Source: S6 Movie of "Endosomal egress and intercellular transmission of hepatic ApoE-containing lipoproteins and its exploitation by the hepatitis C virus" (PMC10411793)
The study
The authors fluorescently tag apolipoprotein E (ApoE), a lipoprotein component, and image how it travels through and leaves human hepatoma cells, with and without HCV replication.

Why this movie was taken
It follows ApoE and two viral proteins at a shorter time interval than the authors' long-term recording (one frame per 30 min). It shows part of a living Huh7-Lunet cell, 48 h after electroporation with a self-replicating HCV subgenomic RNA. The cell stably expresses tagged ApoE and the HCV assembly proteins (core to NS2). Single merged panel: green, ApoE-mTurquoise2; red, NS5A-mCherry (a viral replicase component); cyan, E2-eYFP (a viral envelope glycoprotein). Green plus red looks yellow or orange; red plus cyan looks whitish, as does overlap of all three. Live spinning-disk confocal microscopy with a 60x objective, channels taken one after another; one frame every 10 s, clock 0 to 490 s. Scale bar 1 µm.

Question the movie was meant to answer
How are ApoE, NS5A and E2 signals distributed relative to one another in an HCV-replicating cell, and how do they behave over several minutes?

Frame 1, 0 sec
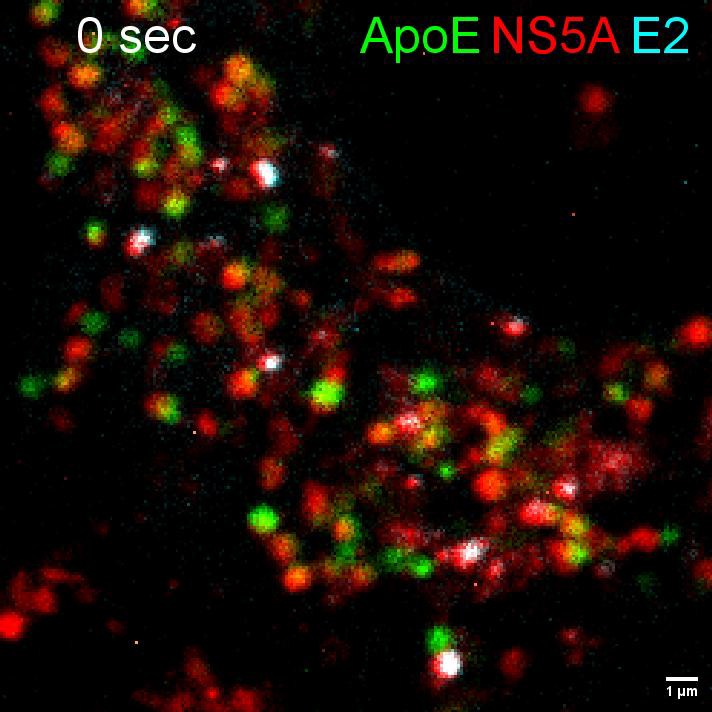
This hepatoma cell copies HCV RNA and also makes lipoprotein components. From other work, NS5A sits on ER-derived double-membrane vesicles, where the RNA is replicated, and at lipid droplets, where it helps deliver RNA for assembly. E2 is an ER-anchored glycoprotein that enters the envelope as particles bud. ApoE enters the ER lumen, is secreted on lipoproteins and associates with infectious HCV particles. Because the replicon lacks structural genes, the stably expressed core-to-NS2 proteins supply the assembly machinery. The movie asks whether ApoE, NS5A and E2 share compartments, and whether they stay or travel together over minutes.

At the start, NS5A is spread through the cytoplasm in many puncta, mostly 1 µm or less across, and in dimmer patches, consistent with established replication. ApoE occupies numerous puncta: some overlap NS5A, others abut it, and several carry little NS5A. E2 is more restricted, with a few intense foci that coincide with or adjoin NS5A over a faint haze, probably ER. One such focus touches an ApoE punctum near the lower edge of the cell. In the merge, whitish foci may or may not include ApoE. Overlap at this resolution suggests shared or apposed compartments, not binding, and one frame cannot show whether these associations last.

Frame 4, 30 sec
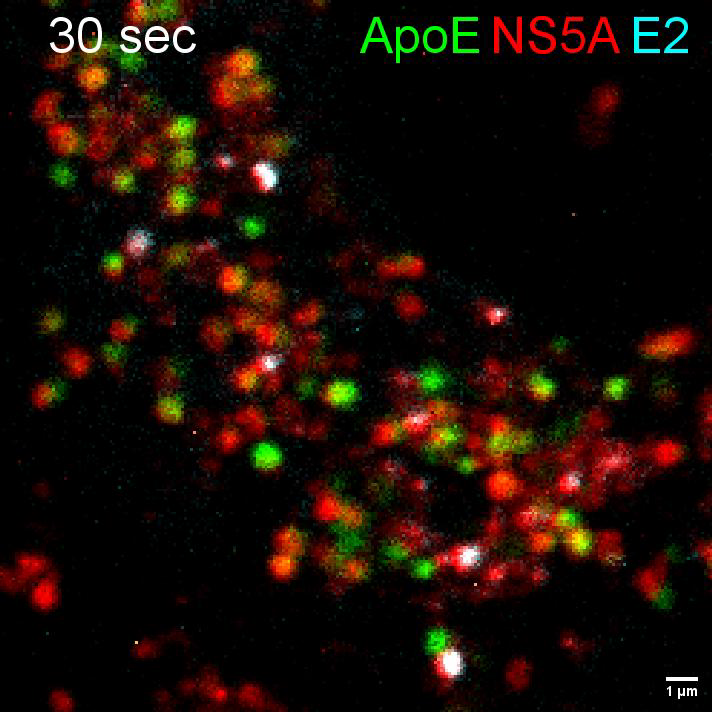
Over these 30 s the compartments separate by mobility: the brightest E2 foci stay put, while some ApoE carriers travel. An intense ApoE punctum with little NS5A, at the edge of the lower cluster, moves about 2 µm away from an NS5A pair and toward mid-cell, barely at first and then at roughly 0.1 µm/s, while the NS5A bodies around it do not shift with it. This uneven, directed movement would fit motor-driven transport of a vesicle or endosome, although three steps cannot exclude other kinds of motion.

Large E2/NS5A foci mostly jiggle in place, as expected if they are anchored in ER-derived membranes. The lowest one keeps its adjoining ApoE punctum throughout, so that contact lasts at least 30 s. A smaller E2/NS5A focus at the cluster's upper margin shifts about 0.6 µm with both signals still together, suggesting a shared or tethered structure.

A bright ApoE punctum in the middle of the cell behaves in a mixed way: an NS5A body abutting it is gone within about 10 s, having moved off or left the focal plane, while weaker NS5A signal overlapping the punctum itself remains. One ApoE compartment can therefore carry NS5A and also brush past separate NS5A bodies.

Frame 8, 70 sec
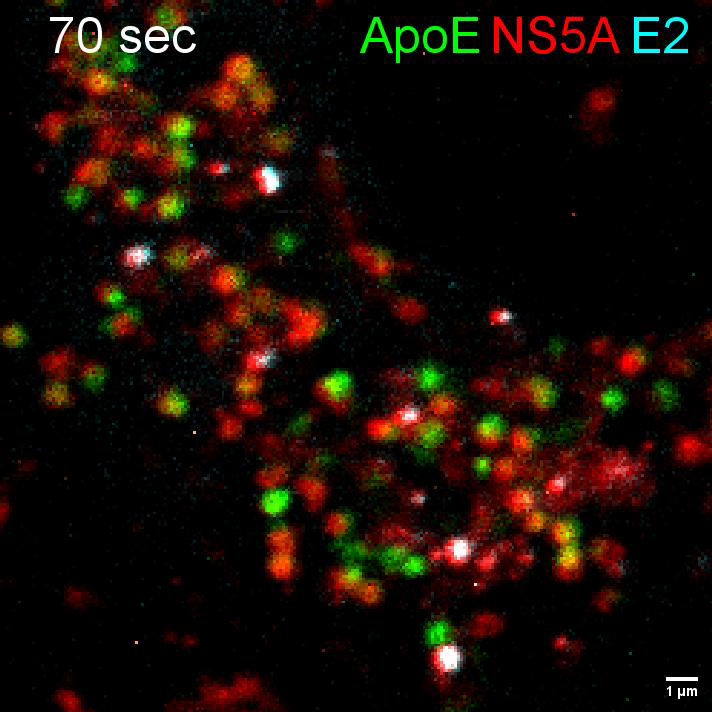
ApoE traffic is stop-and-go here, it can reverse, and some of it carries NS5A. The intense ApoE punctum turns round after 30 s and retraces its path, going back about 1.7 µm by 60 s at roughly 0.06 µm/s, then stalls beside the NS5A bodies it had left, some 0.6 µm from where it began. Nearby NS5A bodies show no matching shift, so this is probably bidirectional motor transport, or recoil on an elastic tether, rather than flow. The stall could reflect detachment from a microtubule or local crowding, and gives no sign of cargo exchange. Another ApoE punctum, nearly NS5A-free, hovers in the upper cytoplasm, then jumps about 1.4 µm in the last 10 s, a burst that fits motor transport.

At the far left, a dimmer punctum positive for both ApoE and NS5A creeps, then speeds up, moving about 1.3 µm outward with both signals together. That supports a shared or tethered carrier better than chance overlap, although E2 is not evident on it.

The bright E2/NS5A foci still shift only a fraction of a micrometre, and the lowest keeps its ApoE neighbour, extending that contact to 70 s. Stable E2 sites and mobile ApoE/NS5A structures therefore appear to be largely distinct populations so far.

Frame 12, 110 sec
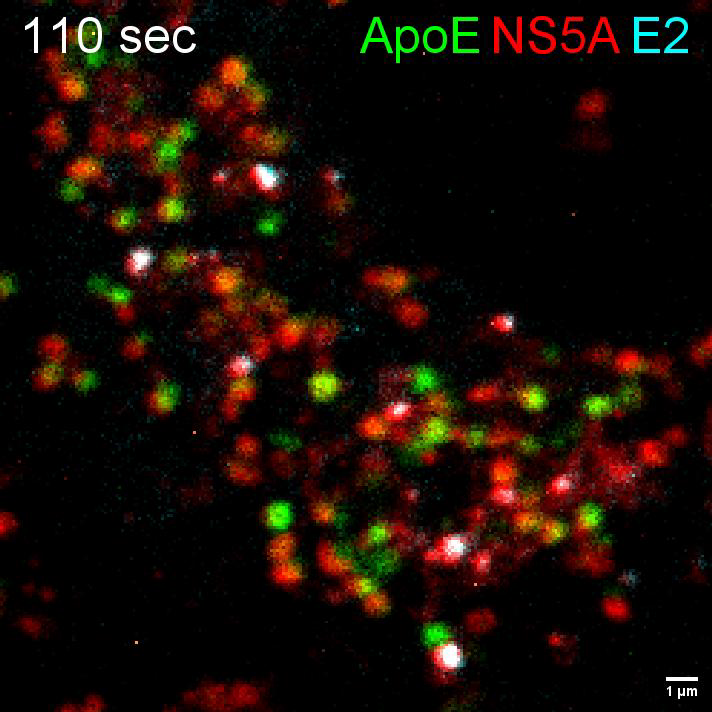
The clearest new evidence for co-transport is at the far left, where the ApoE/NS5A punctum keeps travelling with both signals together. It turns roughly at right angles to its earlier outward run, advances about 0.75 µm by 80 s, pauses for about 10 s, then makes two further steps of about 0.4 µm, covering about 1.6 µm in all. The pause and restart on one new heading, with both signals kept, strengthen the case for a shared or tethered carrier, probably switching cytoskeletal tracks, still without evident E2.

The intense ApoE punctum remains parked above its NS5A neighbours, shifting under 0.5 µm. In mid-cell, a bright ApoE punctum alternates between full and offset overlap with NS5A; because channels are taken in sequence, small movements could produce this without any loss of contact.

NS5A bodies also remodel: a large one left of centre draws out into a row, then appears as smaller puncta, through either fission or rearrangement of clustered vesicles. The brightest E2/NS5A foci stay nearly fixed, and the lowest keeps its ApoE neighbour through 110 s, consistent with durable tethering or apposition.

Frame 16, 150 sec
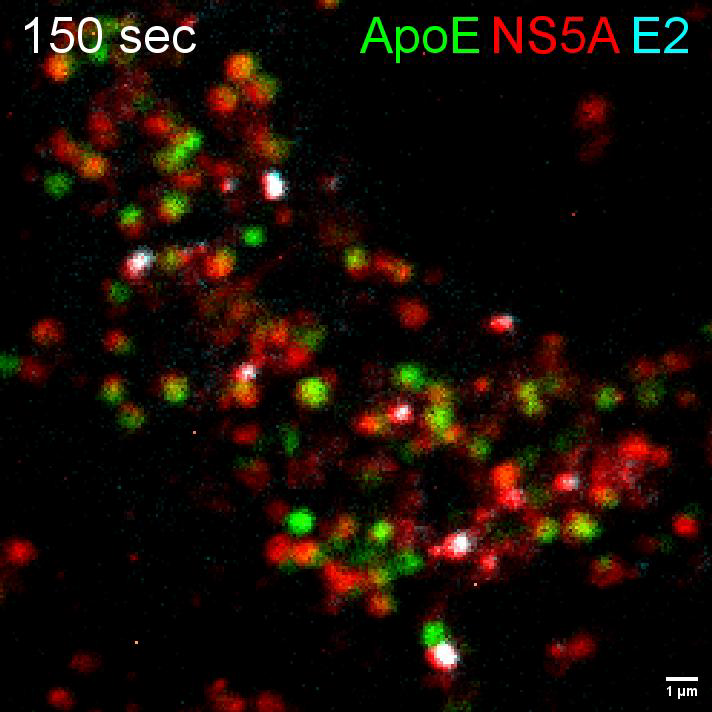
The cell keeps reshuffling its small ApoE and NS5A compartments around E2 sites that hardly move. Near the upper margin of mid-cell, an elongated NS5A body draws out within 10 s; its ApoE-positive end parts from it by 130 s, rejoins at 140 s and is apart again, by about 1.2 µm centre to centre, at 150 s. That back-and-forth favours clustered vesicles sliding past each other over fission. Farther right, a round ApoE/NS5A punctum elongates from 130 s into two lobes, where either process remains possible.

The intense ApoE punctum stays parked until 140 s, then steps about 0.6 µm while the NS5A pair beside it rotates and spreads. It stays close to them without gaining evident NS5A signal, so proximity alone has not produced mixing. By contrast, the bright mid-cell ApoE punctum keeps NS5A overlapping or against it throughout.

The brightest E2/NS5A foci shift at most about 0.4 µm, and the lowest still holds its ApoE neighbour at 150 s, favouring tethering over chance encounter.

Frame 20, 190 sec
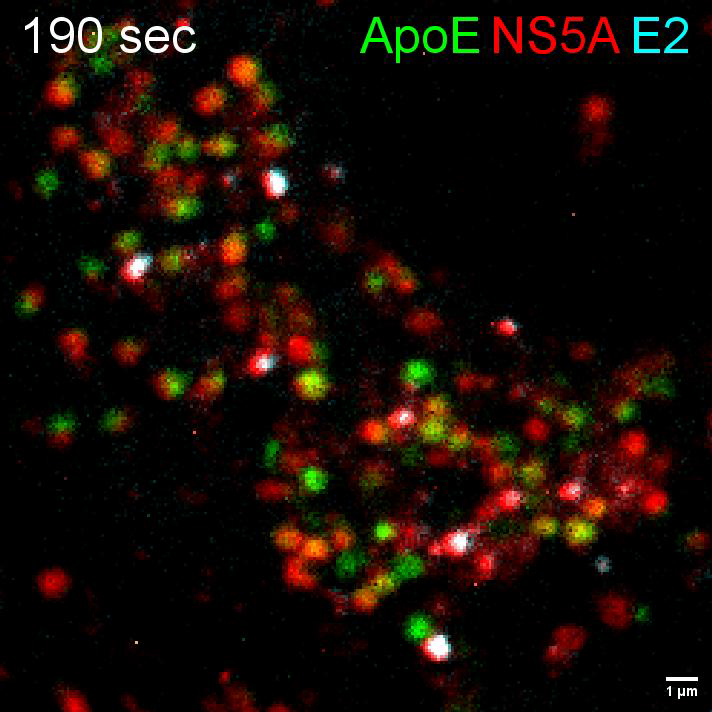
The intense ApoE punctum now leaves its NS5A neighbours. From 150 to 190 s it travels about 1.4 µm, back toward mid-cell, in steps of roughly 0.4 to 0.7 µm that end in one of about 0.2 µm, and it still shows little NS5A. Meanwhile a larger NS5A body draws in beside the pair it left. The long stall was therefore an encounter rather than a lasting association, and probably a transport pause.

By contrast, an ApoE/NS5A punctum on the left apparently shifts about 2 µm outward, including roughly 1.3 µm between 170 and 180 s, with NS5A still against it at the end. This again fits motor-driven movement of joined compartments, although a close neighbour leaves its identity uncertain.

The lowest E2/NS5A focus and its ApoE neighbour drift and rotate slightly together, strengthening the case for tethering through 190 s. Near the lower right margin, a faint E2 focus that is barely visible at 150 s brightens and stands alone by 190 s, with weak NS5A signal on or just beside it and no clear ApoE. Similar faint E2 had appeared in this area since the start, so it probably rose into focus rather than forming here.

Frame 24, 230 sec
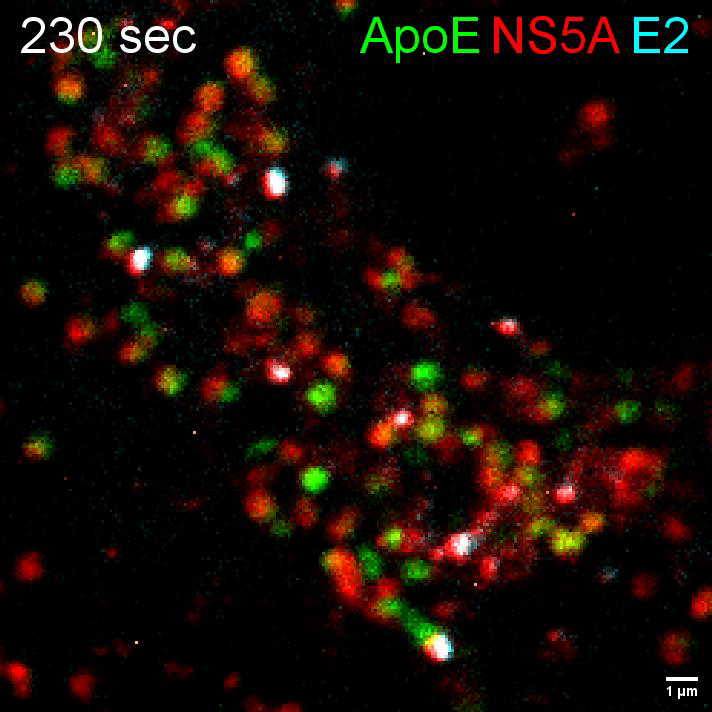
The most durable contact now changes form without breaking. The ApoE neighbour of the lowest E2/NS5A focus stays compact through 220 s, then by 230 s is drawn out into a band of roughly 1.5 to 2 µm, reaching from the focus to ApoE/NS5A material at the cluster's lower margin. One end stays against E2/NS5A, as expected if it is tethered there while the rest is pulled. This could be a tubulating carrier, but a second ApoE vesicle arriving, or motion during exposure, would look similar.

Nearby, several NS5A bodies, some ApoE-positive, line up into a curved chain by 220 s and then bunch into a shorter body by 230 s, more likely clustered vesicles rearranging than proven fusion.

The bright mid-cell ApoE punctum loses much of its NS5A overlap by 230 s, while the adjacent E2/NS5A focus shifts about 0.6 µm with both signals together. Most other bright E2 foci barely move.

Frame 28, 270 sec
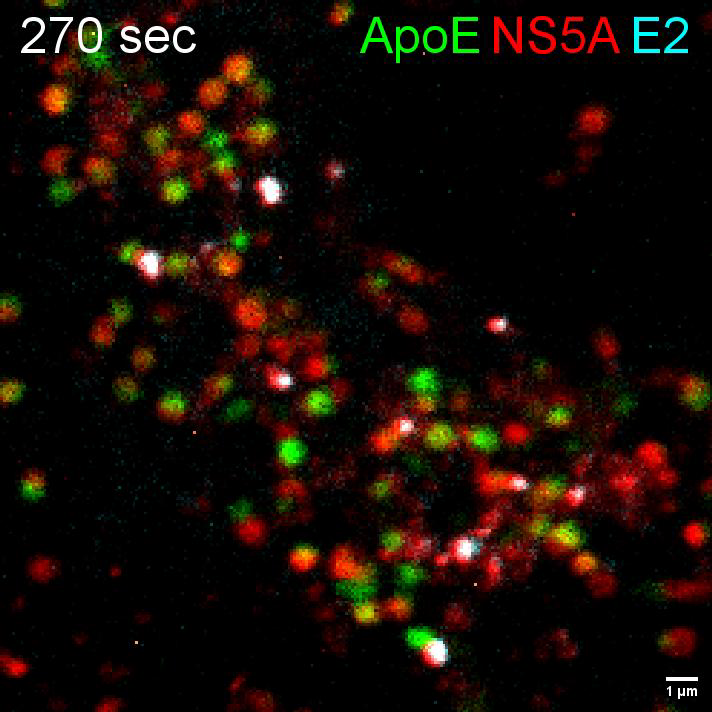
The strongest contact proves elastic, and the bridge from it recurs. The ApoE band at the lowest E2/NS5A focus is gone at 240 and 250 s, but at 260 s dim ApoE again links the compact punctum to an ApoE/NS5A row that has moved close; by 270 s the link has vanished and the punctum is still pressed against the focus. A recurring tubule or a dim second carrier crossing the gap would fit two brief bridges better than a single motion artefact, and the contact with E2 survives both.

Nearby, a rod-like NS5A body with an ApoE-positive end breaks up, and by 270 s a round ApoE/NS5A punctum lies about 1.4 µm from a larger NS5A body, consistent with fission or separation of clustered vesicles. Conversely, two small ApoE puncta in the lower cluster draw together and form one brighter, compact punctum by 270 s, through either fusion or close stacking.

The intense ApoE carrier creeps another 1.1 µm or so at roughly 0.03 µm/s, still without clear NS5A. The mid-cell ApoE punctum regains NS5A overlap at 240 s, so the loss noted at 230 s was momentary. Most bright E2 foci remain nearly fixed.

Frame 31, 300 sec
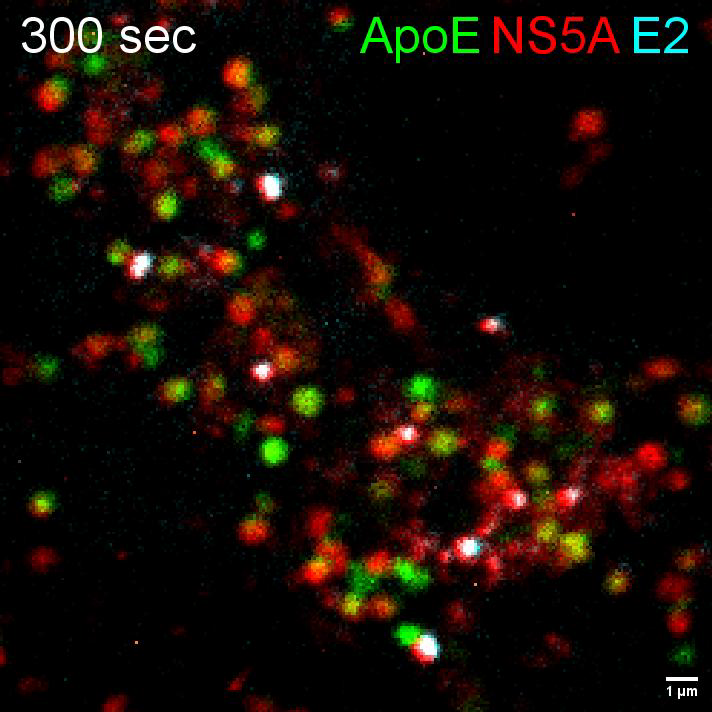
Part of the cytoplasm now drifts as a unit. On the left side of the lower cluster, an intense ApoE punctum, its ApoE neighbour and a nearby E2/NS5A focus all shift 0.4 to 0.7 µm the same way, while E2 foci farther right barely move. Bulk flow or shared tethering explains this better than separate motors, so slow creep of single puncta, such as that noted at 270 s, is weak evidence for motor transport.

The lowest E2/NS5A focus and its ApoE neighbour drift about 0.3 µm together, still in contact at 300 s.

Local rearrangement continues. An ApoE punctum near a mid-cluster E2/NS5A focus becomes smaller and lies between NS5A bodies, in a chain ending at that focus; this could be splitting, or vesicles sliding past each other. Lower down, an ApoE punctum travels nearly 1 µm to abut another, forming a two-lobed body that suggests docking without proven fusion. Near the upper margin, NS5A bodies, one ApoE-positive, form a file about 3 µm long, probably along a cytoskeletal track or ER strand.

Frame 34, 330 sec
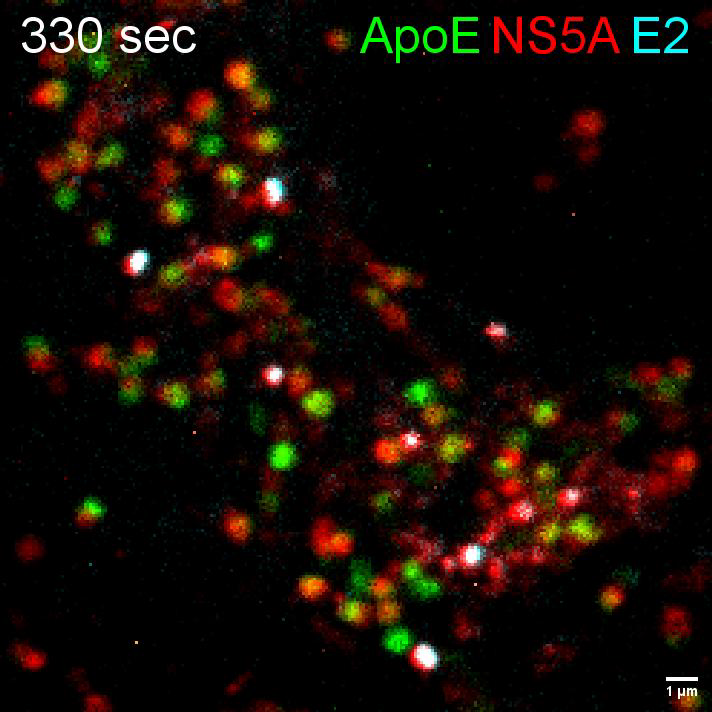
ApoE contacts with E2 sites begin to loosen while the E2 foci themselves hold position. The ApoE punctum at the lowest E2/NS5A focus stays pressed against it through 310 s, then sits about 1 µm away centre to centre, with a narrow gap at 320 and 330 s. A long tether or later re-contact remains possible, so tethering there is now less certain. On the left, another ApoE punctum leaves its E2/NS5A focus, widening from about 0.8 to 1.4 µm, mostly in the last 10 s. Neither takes evident E2 with it.

At the far left, an ApoE/NS5A punctum shifts about 0.7 µm, pauses, then runs roughly 2 µm inward in 10 s with both signals together. This reversal and speed, unmatched by its neighbours' slow drift, suggest bidirectional motor transport.

The file at the upper margin breaks up by 330 s. The two-lobed ApoE body still shows separate lobes, favouring docking over fusion.

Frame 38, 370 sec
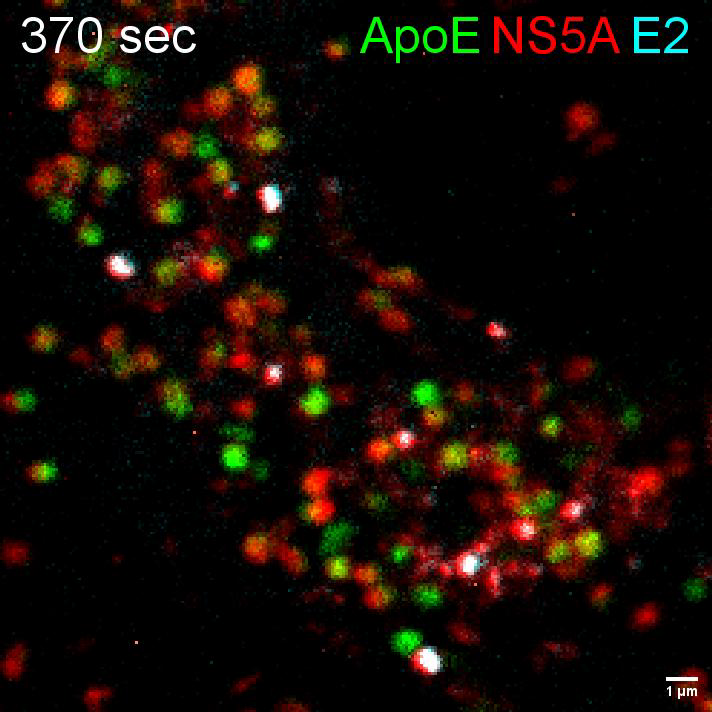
The contact between ApoE and the lowest E2/NS5A focus re-forms: the ApoE punctum is back against the focus by 360 s and stays there at 370 s. The loosening noted at 330 s was therefore temporary, and flexible tethering is again plausible. The left ApoE punctum stays about 1.3 µm from its E2/NS5A focus, so such contacts differ in durability.

The two-lobed ApoE body comes apart between 350 and 360 s, from about 0.75 to 1.65 µm, confirming that docking there did not lead to fusion.

At the far left, the isolated ApoE/NS5A punctum that had run inward runs about 1.8 µm back outward by 340 s, with NS5A trailing ApoE by about 0.6 µm, then parks and the two signals overlap again from 350 s. Sequential channels would give such a lag on a fast structure, so both probably ride together, and a second reversal fits bidirectional motor transport. An intense ApoE punctum with little NS5A wobbles until 360 s, then moves 1.4 µm in 10 s.

NS5A bodies string out beside ApoE by 350 s, separate, and end as a stacked pair, favouring reshuffling of clustered vesicles over permanent fission.

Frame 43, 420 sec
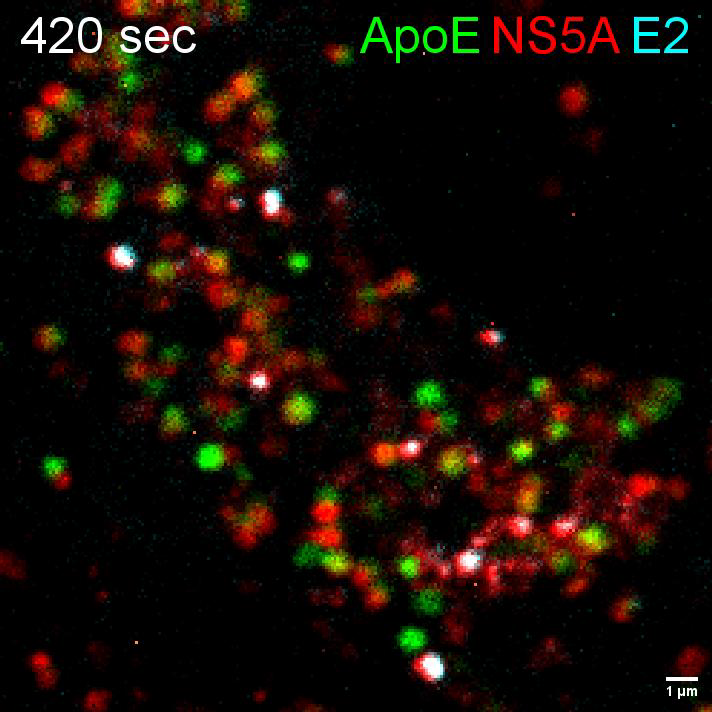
ApoE compartments and NS5A bodies keep parting and meeting again, so losing contact at this scale rarely means a permanent split. The stacked NS5A pair in the lower cluster apparently separates to about 1.6 µm by 380 s, then its members draw together and restack by 420 s, with ApoE at the top. This fits flexible tethering or crowding of separate vesicles, although an incoming body could have replaced one of them.

A small ApoE punctum with little NS5A, near the upper E2/NS5A focus, steps about 1 µm between 380 and 390 s, creeps on, then parks. This short run fits motor transport and takes no evident E2. The intense ApoE punctum instead wobbles back and forth, with little net progress.

By 420 s, an ApoE/NS5A punctum in the lower cluster resolves into side-by-side signals, so its earlier overlap may have been two stacked compartments, though sequential imaging could contribute. The brightest E2 foci barely move, and the lowest keeps ApoE against or very near it.

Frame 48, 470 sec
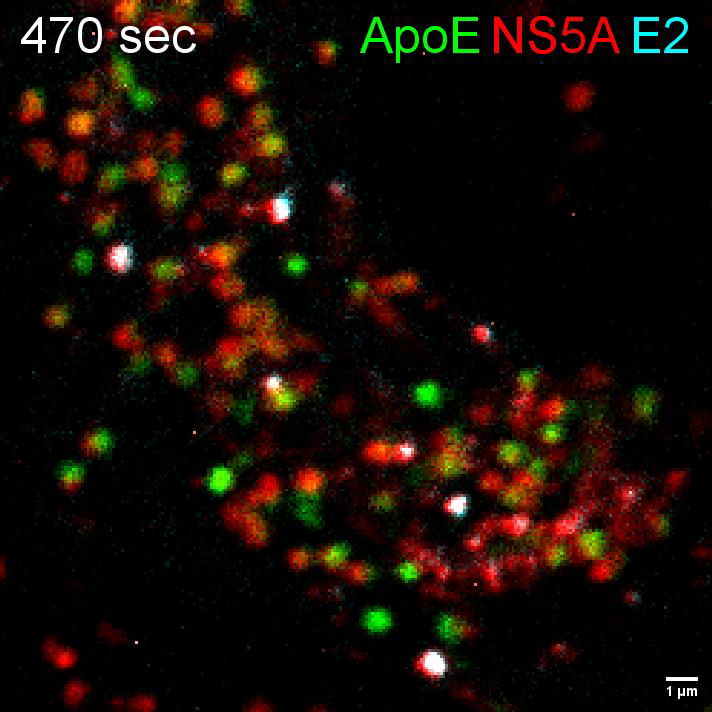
E2 is not purely stationary: one of the brightest E2/NS5A foci in the lower cluster leaves the mesh-like NS5A region, covering about 2 µm by 440 s, with roughly 1.4 µm of it in the last 10 s, then parks inside a dark gap about 2 µm across that had stayed free of all three signals. Both signals travel together and the nearest ApoE punctum stays at least 1 µm away, so this is probably a motor-driven or pulled shared structure. It qualifies the earlier view that mobile carriers and E2 sites are distinct populations.

ApoE contacts also turn over. The ApoE punctum beside the lowest E2/NS5A focus departs from about 430 s, fastest over the next 10 s, reaching about 2.2 µm away by 460 s while the focus stays put. That weakens the case for permanent tethering, although it returned once before. By 470 s a dimmer ApoE punctum has moved to within about 1.2 µm of the same focus, without touching. In mid-cell, the bright ApoE/NS5A punctum and an E2/NS5A focus close from about 1.5 to 0.6 µm and touch by 470 s, without proof of exchange. On the left, an ApoE/NS5A punctum apparently runs about 1.8 µm outward by 450 s, then parks with both signals together.

